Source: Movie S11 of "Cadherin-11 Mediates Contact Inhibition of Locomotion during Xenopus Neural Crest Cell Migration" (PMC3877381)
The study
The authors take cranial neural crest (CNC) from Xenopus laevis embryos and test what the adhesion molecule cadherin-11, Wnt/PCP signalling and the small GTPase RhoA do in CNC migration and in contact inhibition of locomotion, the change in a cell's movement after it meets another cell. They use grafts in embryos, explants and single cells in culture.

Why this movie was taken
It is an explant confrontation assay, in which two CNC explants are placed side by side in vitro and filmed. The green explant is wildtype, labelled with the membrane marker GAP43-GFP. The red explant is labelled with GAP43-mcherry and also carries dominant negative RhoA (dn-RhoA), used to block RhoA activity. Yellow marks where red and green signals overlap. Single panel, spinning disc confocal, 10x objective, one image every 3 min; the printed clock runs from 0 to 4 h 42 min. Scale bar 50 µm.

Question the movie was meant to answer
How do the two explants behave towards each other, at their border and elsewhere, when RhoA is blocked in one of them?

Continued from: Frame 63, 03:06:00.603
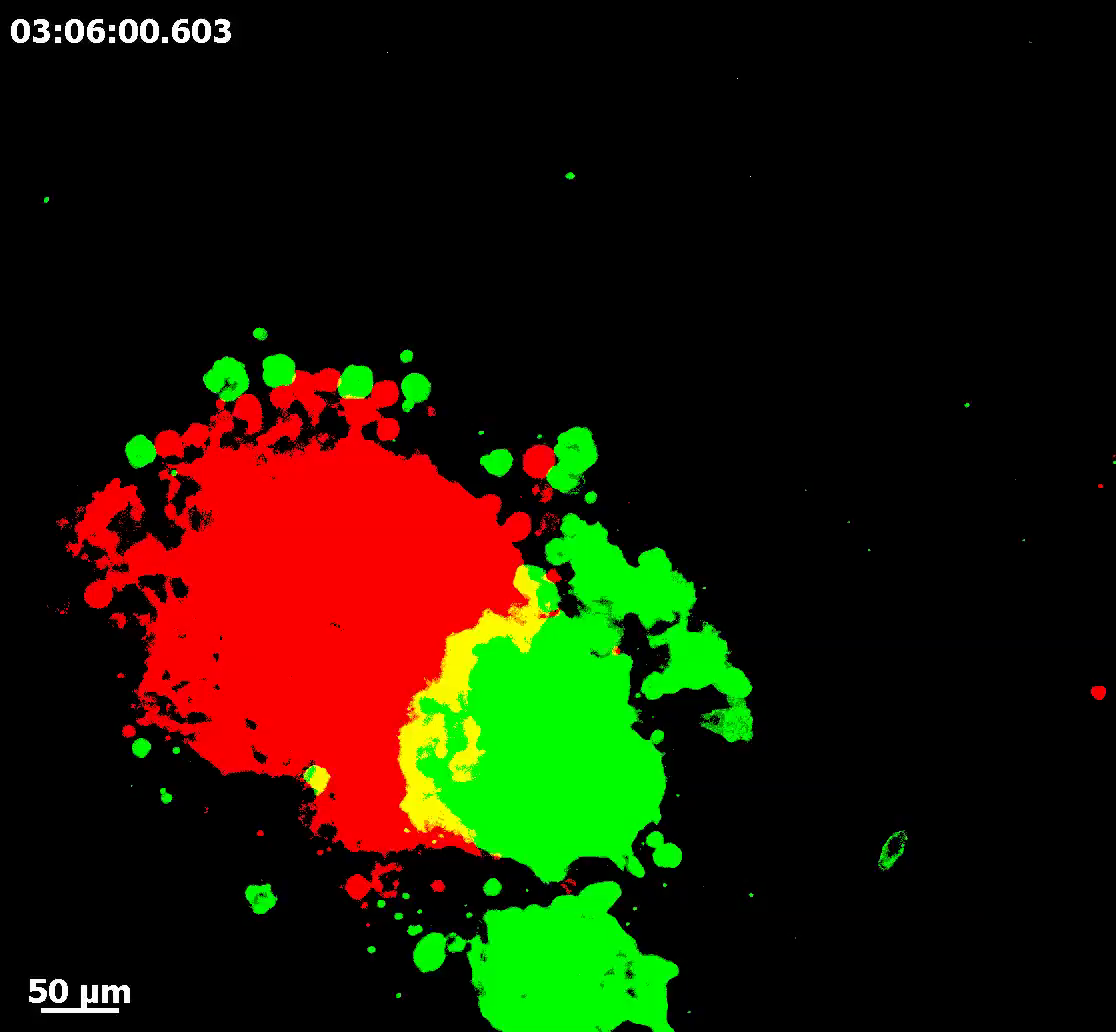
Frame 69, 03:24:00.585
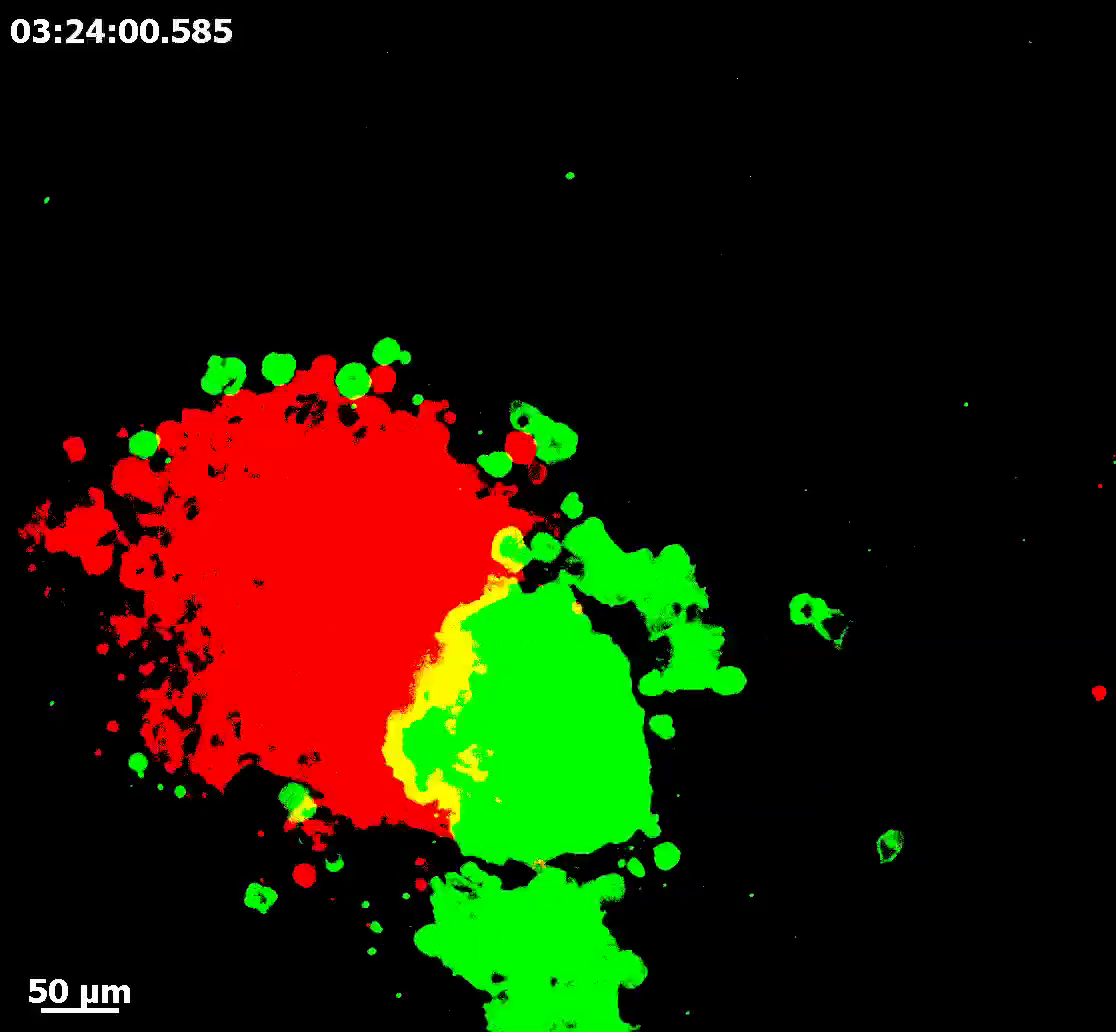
The wildtype flank is still shedding cells. The cell at the outer tip of the chain detaches by about 03:12, covering roughly 50 µm in 6 min, then slows to near 3 µm/min, as expected if release from contact frees it to polarise outward. The chain refills much of its cleft, then parts from the core again by 03:24, so separation is still reversible. The lower lobe shifts about 35 µm toward the dn-RhoA side and closes on the core.

The dn-RhoA far flank loosens strongly as it spreads some 20-25 µm: gaps already open by 03:06 multiply after 03:12 to about 8% of the sheet at 03:18, then partly close. Weak RhoA signalling may itself undermine adhesion; in avian trunk neural crest, blocking Rho or ROCK lowers membrane N-cadherin and stress fibres and speeds emigration [PMC2577655].

At the border, the mCherry finger breaks into islands inside the wildtype core while the overlap front advances about 10 µm. A rounded GFP-positive cell rimmed by overlap separates from the border's upper end, possibly enclosed by dn-RhoA cells, though layering could look the same. The GFP-positive spot noted earlier now protrudes from the dn-RhoA lower margin, favouring a loosely attached cell over an invader.

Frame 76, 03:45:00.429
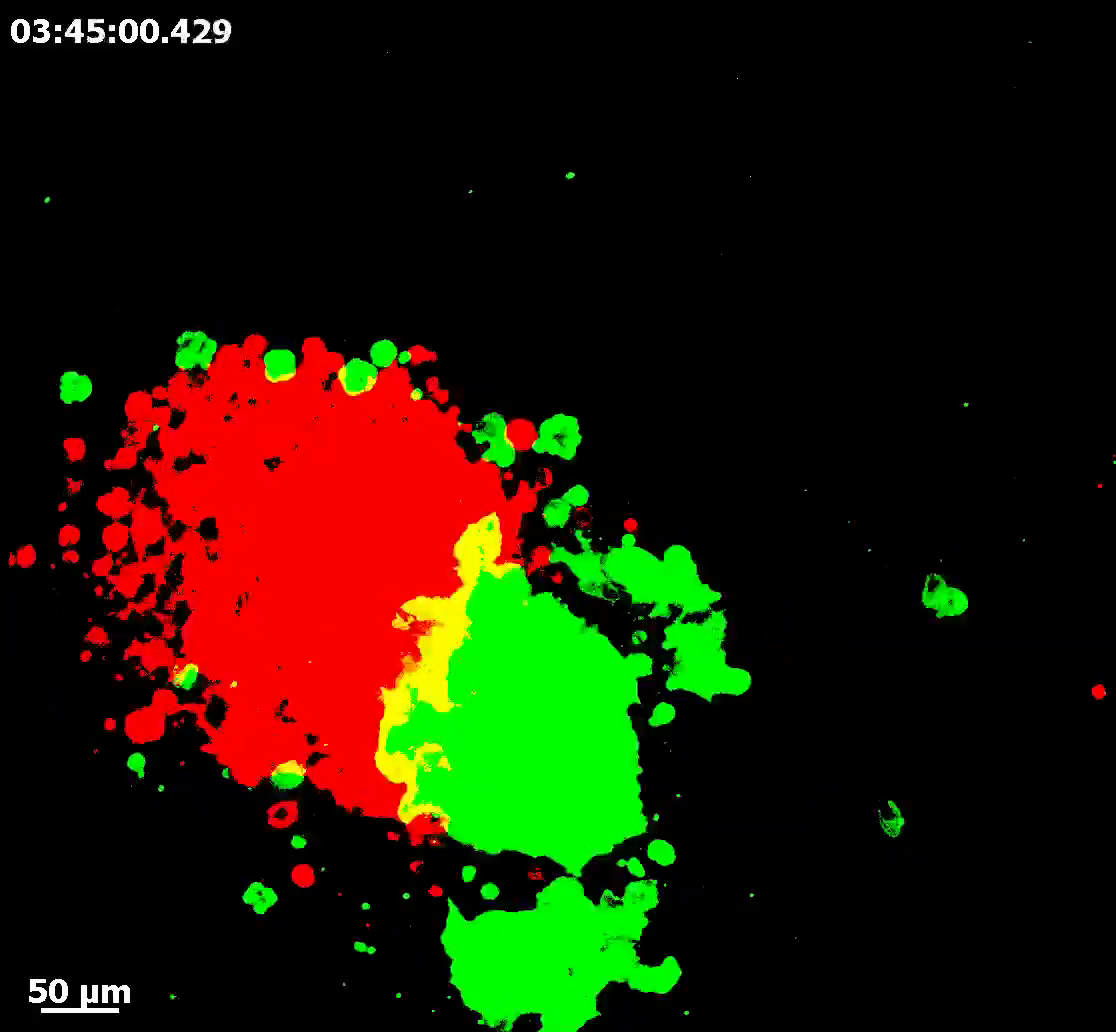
The dn-RhoA far flank is now coming apart. Its ragged lobe breaks into separate rounded cells, most clearly after 03:36, which strengthens the earlier sign of loosening, although few spread or travel far. Adhesion is probably failing there without efficient polarised migration.

At the border, a GFP-positive hook reaches about 30 µm into the dn-RhoA side by 03:36, then thickens and only partly persists. The wildtype cell that had separated from the border's upper end rejoins it and becomes almost wholly overlapped. A GFP-positive speck also appears about 75 µm inside the dn-RhoA sheet around 03:27, enlarges to nearly the size of a small rounded cell, and shifts some 60 µm to the far flank. Together these favour real interpenetration, as expected if contacts trigger little RhoA-driven repulsion, but the speck's origin is untraceable, and its growth from almost nothing fits a cell emerging from above or below the sheet.

The wildtype core stays compact. The lower lobe retracts into a rounder mass, repeatedly touching and nearly leaving the core. The detached outer cell shifts roughly 75 µm by 03:30, about 50 µm of it within 3 min, then stalls, too abruptly for steady crawling.

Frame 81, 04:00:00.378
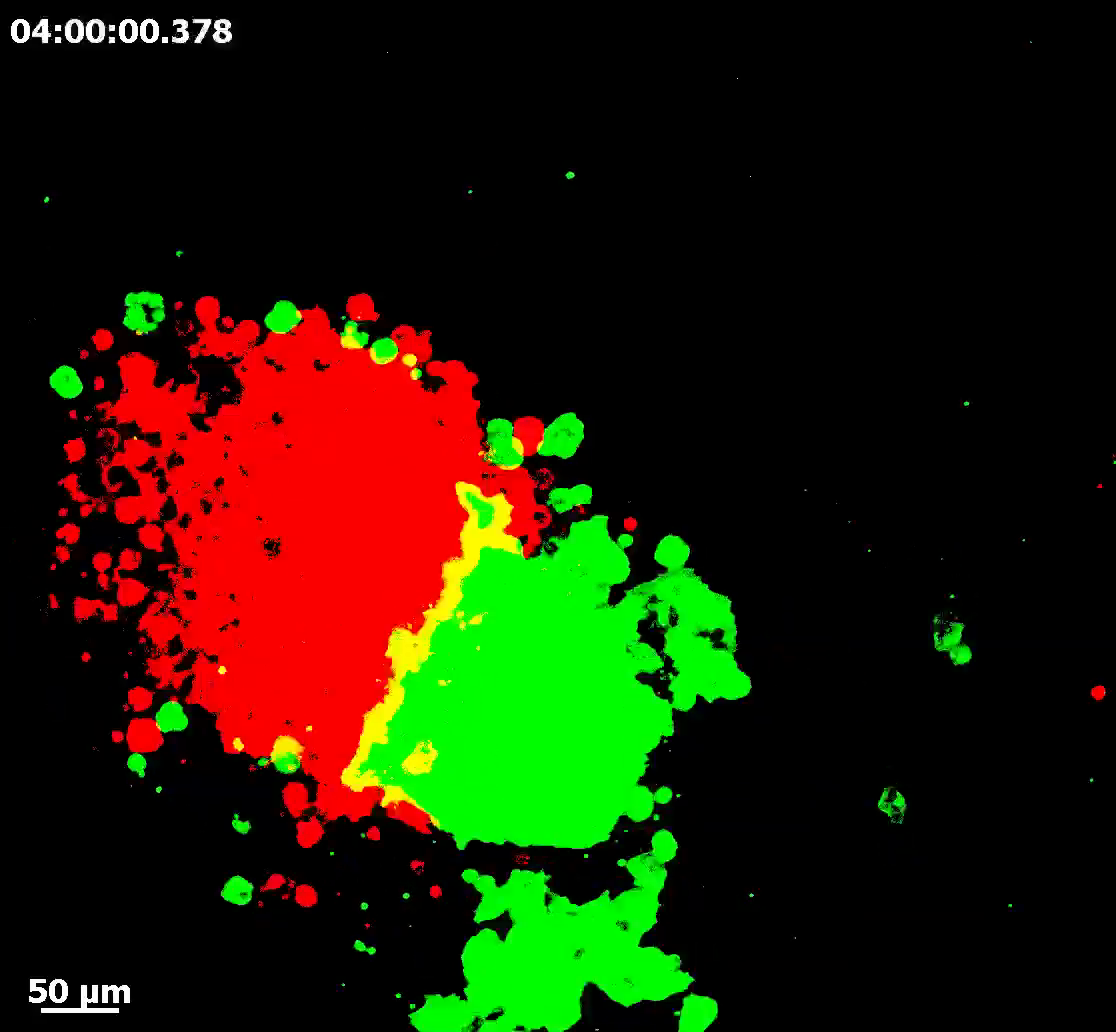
The border is becoming smoother, which weakens my earlier case for deepening invasion. The wildtype hook is gone by 03:51, and the overlap narrows from about 25-30 to 15-20 µm along most of the contact. The front still shifts about 5-12 µm into the dn-RhoA side along most of its length and up to about 25 µm near its lower end, so the wildtype core is probably displacing or covering its neighbour as a sheet. Limited interlocking remains: the wildtype cell at the upper end is still ringed by overlap, and an mCherry-positive island, cut off by about 03:54, lies inside the core.

The core spreads outward by about 20 µm and recaptures the inner part of the chain by 03:54. The lower lobe bridges to it at 03:51, parts again, then becomes ragged, so wildtype adhesions keep reforming and failing.

The dn-RhoA upper edge advances about 20 µm while its lower far corner withdraws. Gaps enlarge on its far flank, again with mostly rounded cells. The GFP-positive spot that crossed to this flank now lies outside it as a rounded cell, more like a passenger than an integrated invader.

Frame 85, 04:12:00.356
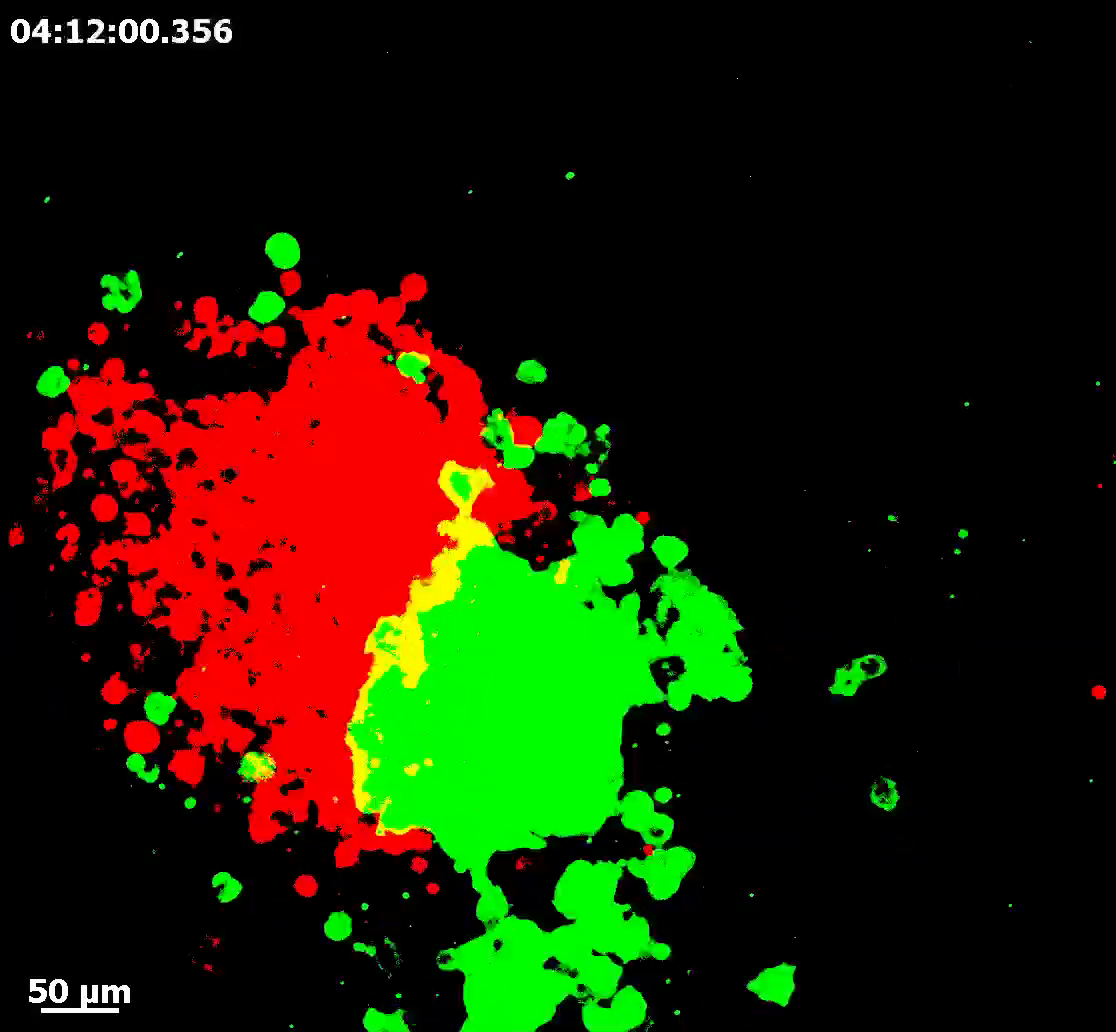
The lower half of the wildtype core shifts as a sheet toward the dn-RhoA explant. Its front advances about 10-15 µm, and up to 30 µm at the lowest corner, and becomes convex, mostly between 04:03 and 04:09, while its opposite edge withdraws by up to about 30 µm, so displacement or overriding explains this better than cell-by-cell invasion. The overlap thins to about 5-10 µm there, and the mCherry-positive island dwindles to specks, but a 30-35 µm patch persists midway along the border. Interlocking is therefore local and unstable.

Wildtype contacts remain dynamic. The core and lower lobe extend toward each other and bridge by 04:12, even as the lobe opens gaps and releases an elongated cell that moves outward, then slows and becomes less elongated. A detached flank cell instead returns about 65 µm toward the explant. Co-attraction through C3a, by which Xenopus neural crest cells near a cluster turn back to it [PMC3272547], could cause this, but random turning would look similar.

The dn-RhoA sheet loosens further: gaps spread inward from its far flank and a cleft isolates rounded cells at its upper corner, consistent with weakened cohesion.

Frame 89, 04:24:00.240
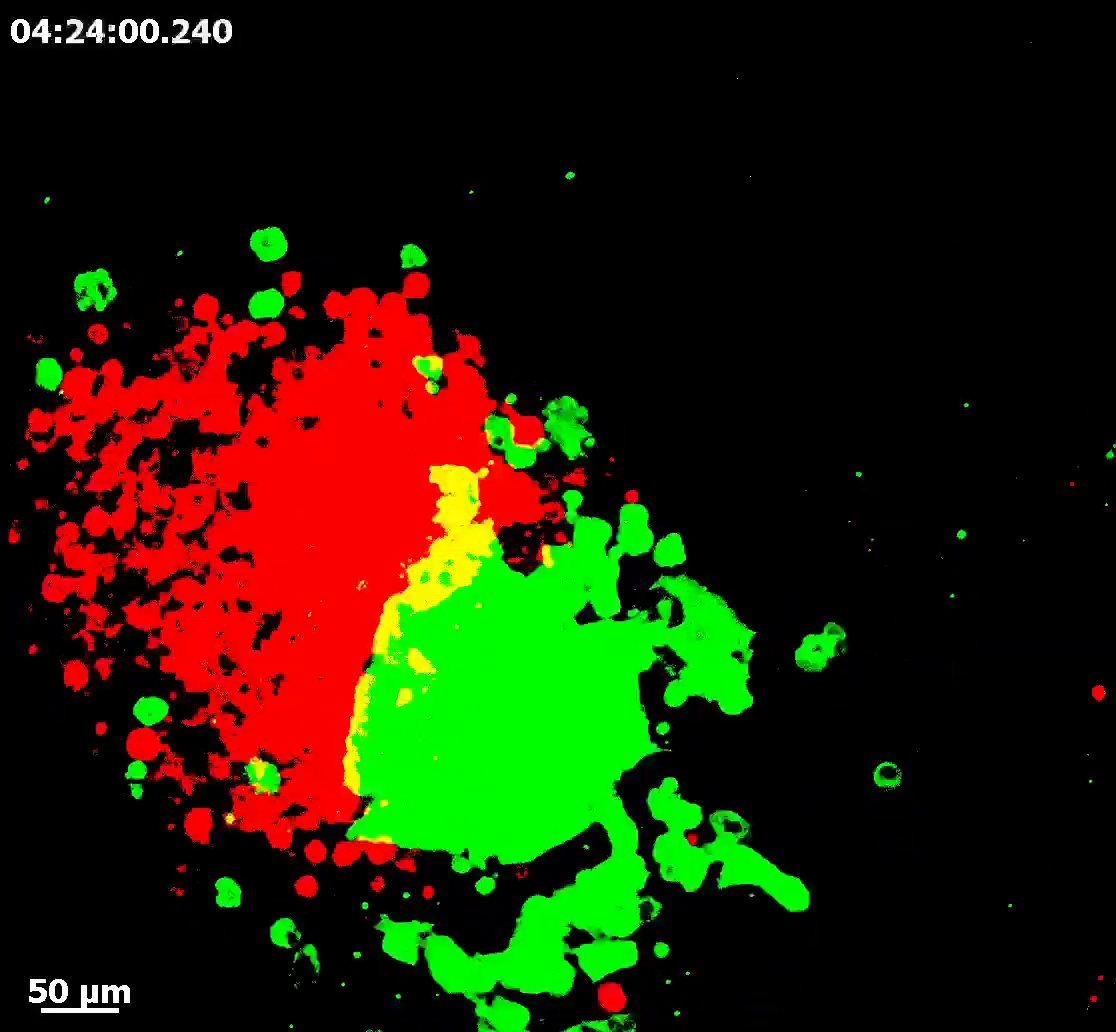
The wildtype explant keeps breaking and remaking its connections. The bridge between core and lower lobe snaps by 04:15. The lobe then draws toward the core, thins into a ragged strand and reconnects at the core's outer corner by 04:24. The cell released earlier moves back about 60 µm, roughly 5 µm/min, and joins the neighbouring cluster as an elongated arm. The detached flank cell also comes about 25 µm closer. These returns fit co-attraction but do not prove it. The core spreads about 20-25 µm into free space, while gaps separate cells at its upper flank.

At the border, the advance has mostly stalled, except for about 15-20 µm at the lower end. The midway patch breaks into islands within the core, while the ringed wildtype cell becomes almost fully overlapped and merges with a 30-40 µm zone. Local intermixing or layering persists.

In the dn-RhoA sheet, gaps spread farther inward, but the upper cleft partly fills, so loosening there is reversible.

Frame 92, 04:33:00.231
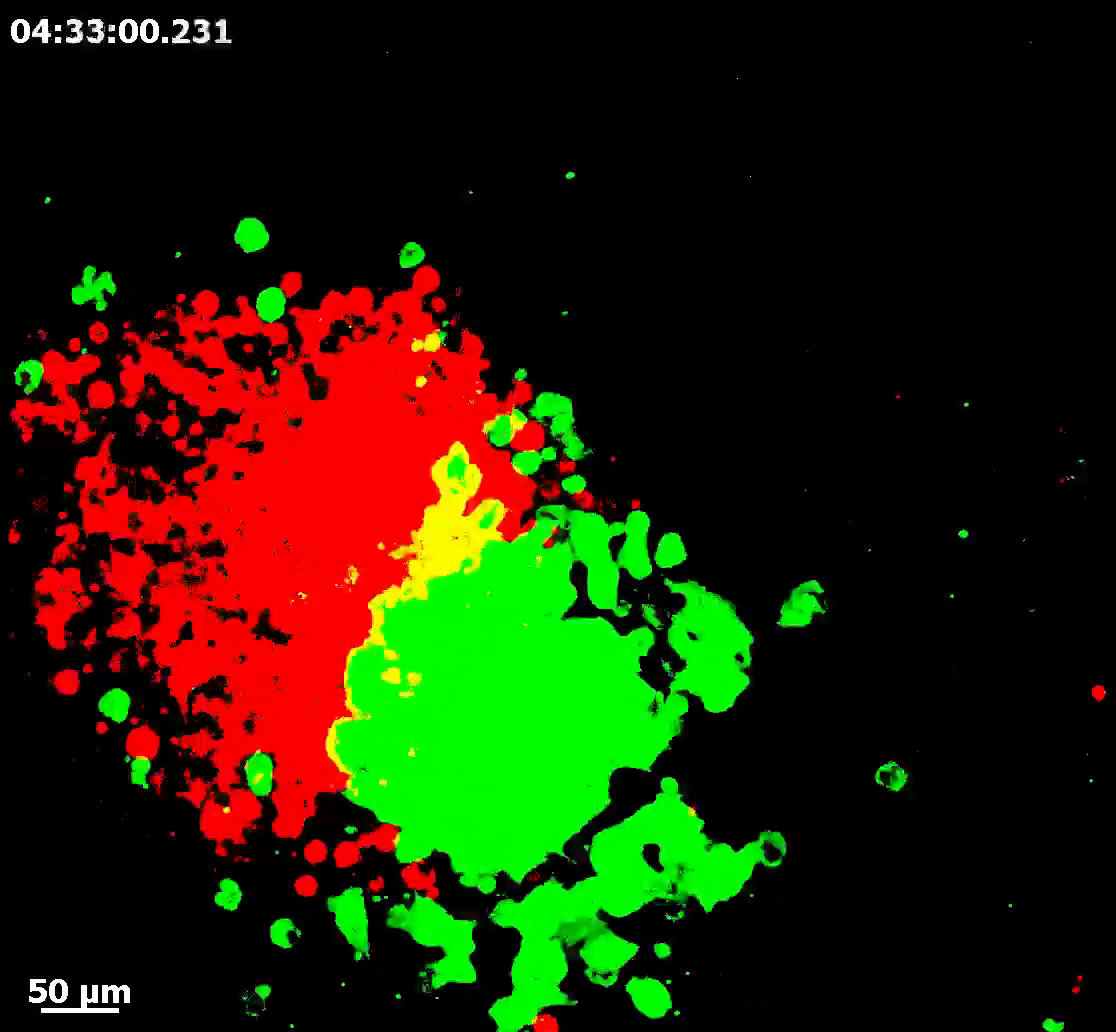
The wildtype explant again exchanges one connection for another. The strand between core and lower lobe snaps by 04:27. The lobe then fuses with the neighbouring cluster by 04:30, including the elongated arm, which had briefly separated and now draws its tip back about 35 µm. Meanwhile cells break off the lobe's other end, one elongating as it moves about 30 µm away. Adhesion is probably remade wherever edges meet and lost where traction wins. The detached flank cell moves about 30 µm, mostly sideways, so it gives little further support for co-attraction.

The core rounds up, withdrawing its lower border corner about 30 µm while bulging some 15 µm into the dn-RhoA side just above. The front becomes scalloped with a thin overlap, fitting pushing or overriding by a coherent sheet. At the upper end, the nearly covered wildtype cell regains a GFP-only centre inside an overlap ring, so last interval's merging was not stable and layering remains possible.

In the dn-RhoA sheet, gaps multiply along the upper margin and far flank, extending loosening without much dispersal.

